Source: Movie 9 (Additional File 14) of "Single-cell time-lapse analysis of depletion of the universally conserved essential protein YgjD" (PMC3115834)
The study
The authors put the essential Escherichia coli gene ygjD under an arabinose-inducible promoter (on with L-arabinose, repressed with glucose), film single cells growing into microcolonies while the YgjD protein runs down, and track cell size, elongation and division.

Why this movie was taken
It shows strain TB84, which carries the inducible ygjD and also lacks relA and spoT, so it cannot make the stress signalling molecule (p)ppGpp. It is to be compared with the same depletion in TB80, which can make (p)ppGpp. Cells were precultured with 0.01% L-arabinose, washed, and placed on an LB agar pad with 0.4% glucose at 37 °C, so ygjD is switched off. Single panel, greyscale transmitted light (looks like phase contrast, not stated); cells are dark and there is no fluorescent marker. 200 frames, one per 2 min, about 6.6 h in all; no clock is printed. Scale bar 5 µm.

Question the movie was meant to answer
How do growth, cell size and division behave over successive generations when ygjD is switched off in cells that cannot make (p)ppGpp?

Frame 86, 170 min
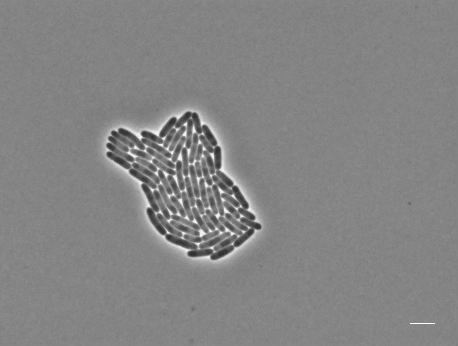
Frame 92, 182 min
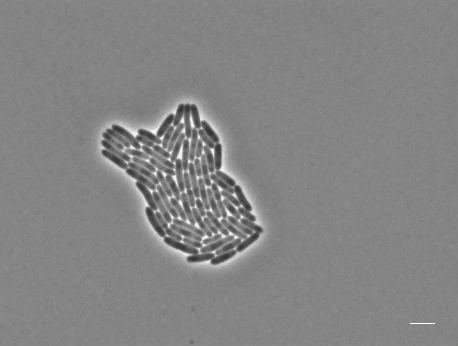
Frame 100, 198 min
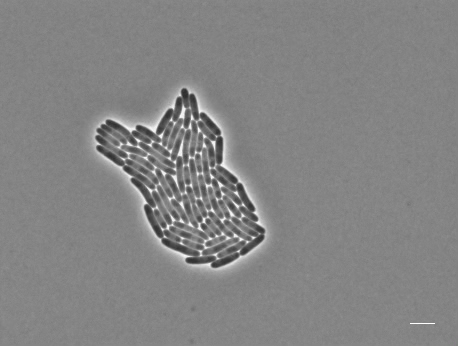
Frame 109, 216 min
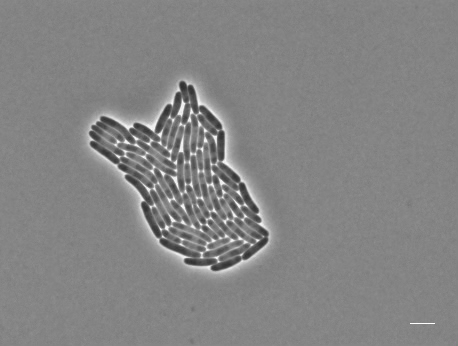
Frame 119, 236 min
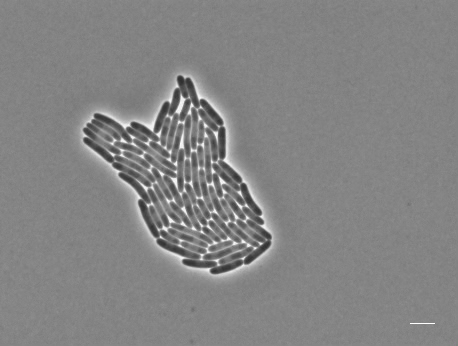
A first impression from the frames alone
Division ends at a cut-off in time rather than at a size: rods passing 7 µm after about 195 min do not divide. Earlier cells divided at about 5–6 µm, with one late divider near 7 µm. Inner rods still split at about 164–166, 178 and 184–194 min. After that no followed edge rod separates, although colony area grows another 1.6-fold or so and rods pass 8, 10 and 12 µm without a waist. Reaching division length is therefore no longer enough. Inference: septation may need a minimum rate of synthesis or level of a short-supply division protein, and growth crossed that level near 195 min (doubling time about 100 min). Raised (p)ppGpp is known from other work to suppress some E. coli division and wall-synthesis defects, so its absence may raise the threshold.

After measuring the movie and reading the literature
Cells stop dividing but keep getting longer
In this one colony of bacteria that cannot make the alarm molecule (p)ppGpp, running out of the YgjD protein stopped all division about three hours in, yet the 73 cells kept growing for three and a half hours more, most of them past the length at which the last dividers had split.

The test that went against the title comes first. 'A cut-off in time' is not shown. Growth slows steadily, and after 194 min no long cell grew as fast as the earlier dividers, so time and growth rate cannot be told apart then. No FtsZ, DNA or rescue test exists in this movie, so the cause is untested.

What is seen is clear. I outlined every cell in the last frame and carried the outlines back. 0 of 73 cells, inner or outer, divide from 194 to 398 min, while total length grows 1.58-fold. The same tracking finds eight divisions from about 166 to 186 min, each visible by eye. Those mothers were 5.4-7.2 µm long; 53 of the 57 cells outside these eight families ended longer than the longest of them. At matched length there were 8 divisions in 13.8 cell-hours before 190 min and none in 63.6 after. Length alone is therefore not enough. The stop is the tail of a decline: 8 long cells were already undivided at 166 min.

Growth rate is a real alternative to time. Before 190 min, at matched length, faster cells gave 7 divisions in 7.8 cell-hours and slower ones none in 7.7. Seven of eight dividers outgrew the median of 57 contemporaries (P = 0.0003). Against this, one divider was average, another window gave P = 0.12, the test was post hoc, and it was not length-matched.

This favours the first reader's idea of a minimum synthesis rate, but only in part. TB80 goes on dividing at a lower rate than TB84 had at its arrest, so any threshold would have to depend on (p)ppGpp; ppGpp is known to favour divisome assembly, though not through FtsZ level (PMC10746185). Failed DNA replication or segregation is a serious rival: Figure S8C shows long TB84 cells with little DNA.

The other four movies opened keep dividing; none is TB84, so repeatability rests on the paper's plots. The source paper already reports the core: TB84 stops dividing, not only because growth slows, and looks like division-blocked filaments. Figure S6 has a colony flat near 73 cells from about 185-190 min, very probably this one. What is left is the long growth after arrest and the growth-rate link in one colony. These refine a published result.

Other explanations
The tests that would decide are absent: FtsZ/divisome and DNA reporters, FtsZ supply, (p)ppGpp restored.
1. First reader's version: minimum synthesis rate or level of a division protein, raised by lack of (p)ppGpp (about 40% as main cause, the (p)ppGpp part less). For: last dividers grew faster, and in the length-matched window 7 divisions fell in the fast band and 0 in the slow band with equal exposure; ppGpp favours divisome assembly (PMC10746185); an FtsZ threshold predicts first division in starvation (PMC6217170). Against: one divider, 14/15, was only at the 46th percentile and 0.29 per h in another window; the 78-96 window gave P = 0.12; between 1 and 31 of 57 non-dividers grew faster than each divider, some no doubt too short to divide. TB80 went on dividing at about 0.17-0.35 per h by area (my arithmetic), below TB84's 0.43 at arrest, so no universal rate threshold; a (p)ppGpp-dependent one survives. PMC10746185 reports that raised ppGpp does not change FtsZ protein level, which weakens the simple supply form.
2. DNA replication or segregation fails first (about 30%). For: Figure S8C, compact DNA in a small part of long TB84 cells; authors doubt a direct division block for this reason. Against: few cells, one time, liquid culture; order unknown.
3. Several processes fail together through aberrant protein, the authors' suggestion (about 20%).
4. Crowding, nutrients or light (under 5%): larger MG1655 colonies keep dividing.
5. Missed internal septa or unseparated daughters (about 5%): earlier septa were detected, but phase images cannot exclude closed septa without separation.

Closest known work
Nearest: PMC3115834, the source (opened): same strain, same plateau, same long end state. Left over: lengthening up to 398 min without division in 73 cells, the length-matched test, and the link between growth rate and the last divisions in TB84 (the paper reports rate-interval coupling for sisters in TB80). PMC10746185 (opened, passages): ppGpp promotes divisome assembly, ppGpp0 cells about twofold longer and partly filamentous; no YgjD depletion. PMC6217170 (opened, passages): FtsZ synthesis and degradation set first division in starved cells; different condition. PMC11796413 (opened, passages): relA spoT cells filamentous on LB pads; no depletion. PMC4330362 (opened; no match for division, elongated, filament or ppGpp): YgjD complex in t6A synthesis. PMC5061873 and PMC6133276 (abstracts only): FtsZ-deprived filaments grow without dividing. Handford 2009 known only as cited in the source.

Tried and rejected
Raw segment counts (87 at frame 100, 72 at frame 200) fall through over-splitting at bright mid-cell bands; replaced by label propagation. Labels 5, 22, 42, 49, 66, 69 and 73 were broken in two by the segmenter at frame 98 but continuous later; close zooms of 5 and 73 showed no lasting gap. Pairs 50/75, 41/74, 30/73, 26/39, 11/12, 37/46, 6/26, 31/55 and 24/34 flagged after frame 98 are contacts between labels already separate at frame 98. Edge-versus-inner comparison discarded (2 edge cells). Divider growth rate was measured several ways: a check (P = 0.0002, labels leak into mothers), a check (P = 0.018 and 0.12, windows straddle divisions), a check (P = 0.0003, windows end before separation); the last is preferred but was chosen after seeing the others.

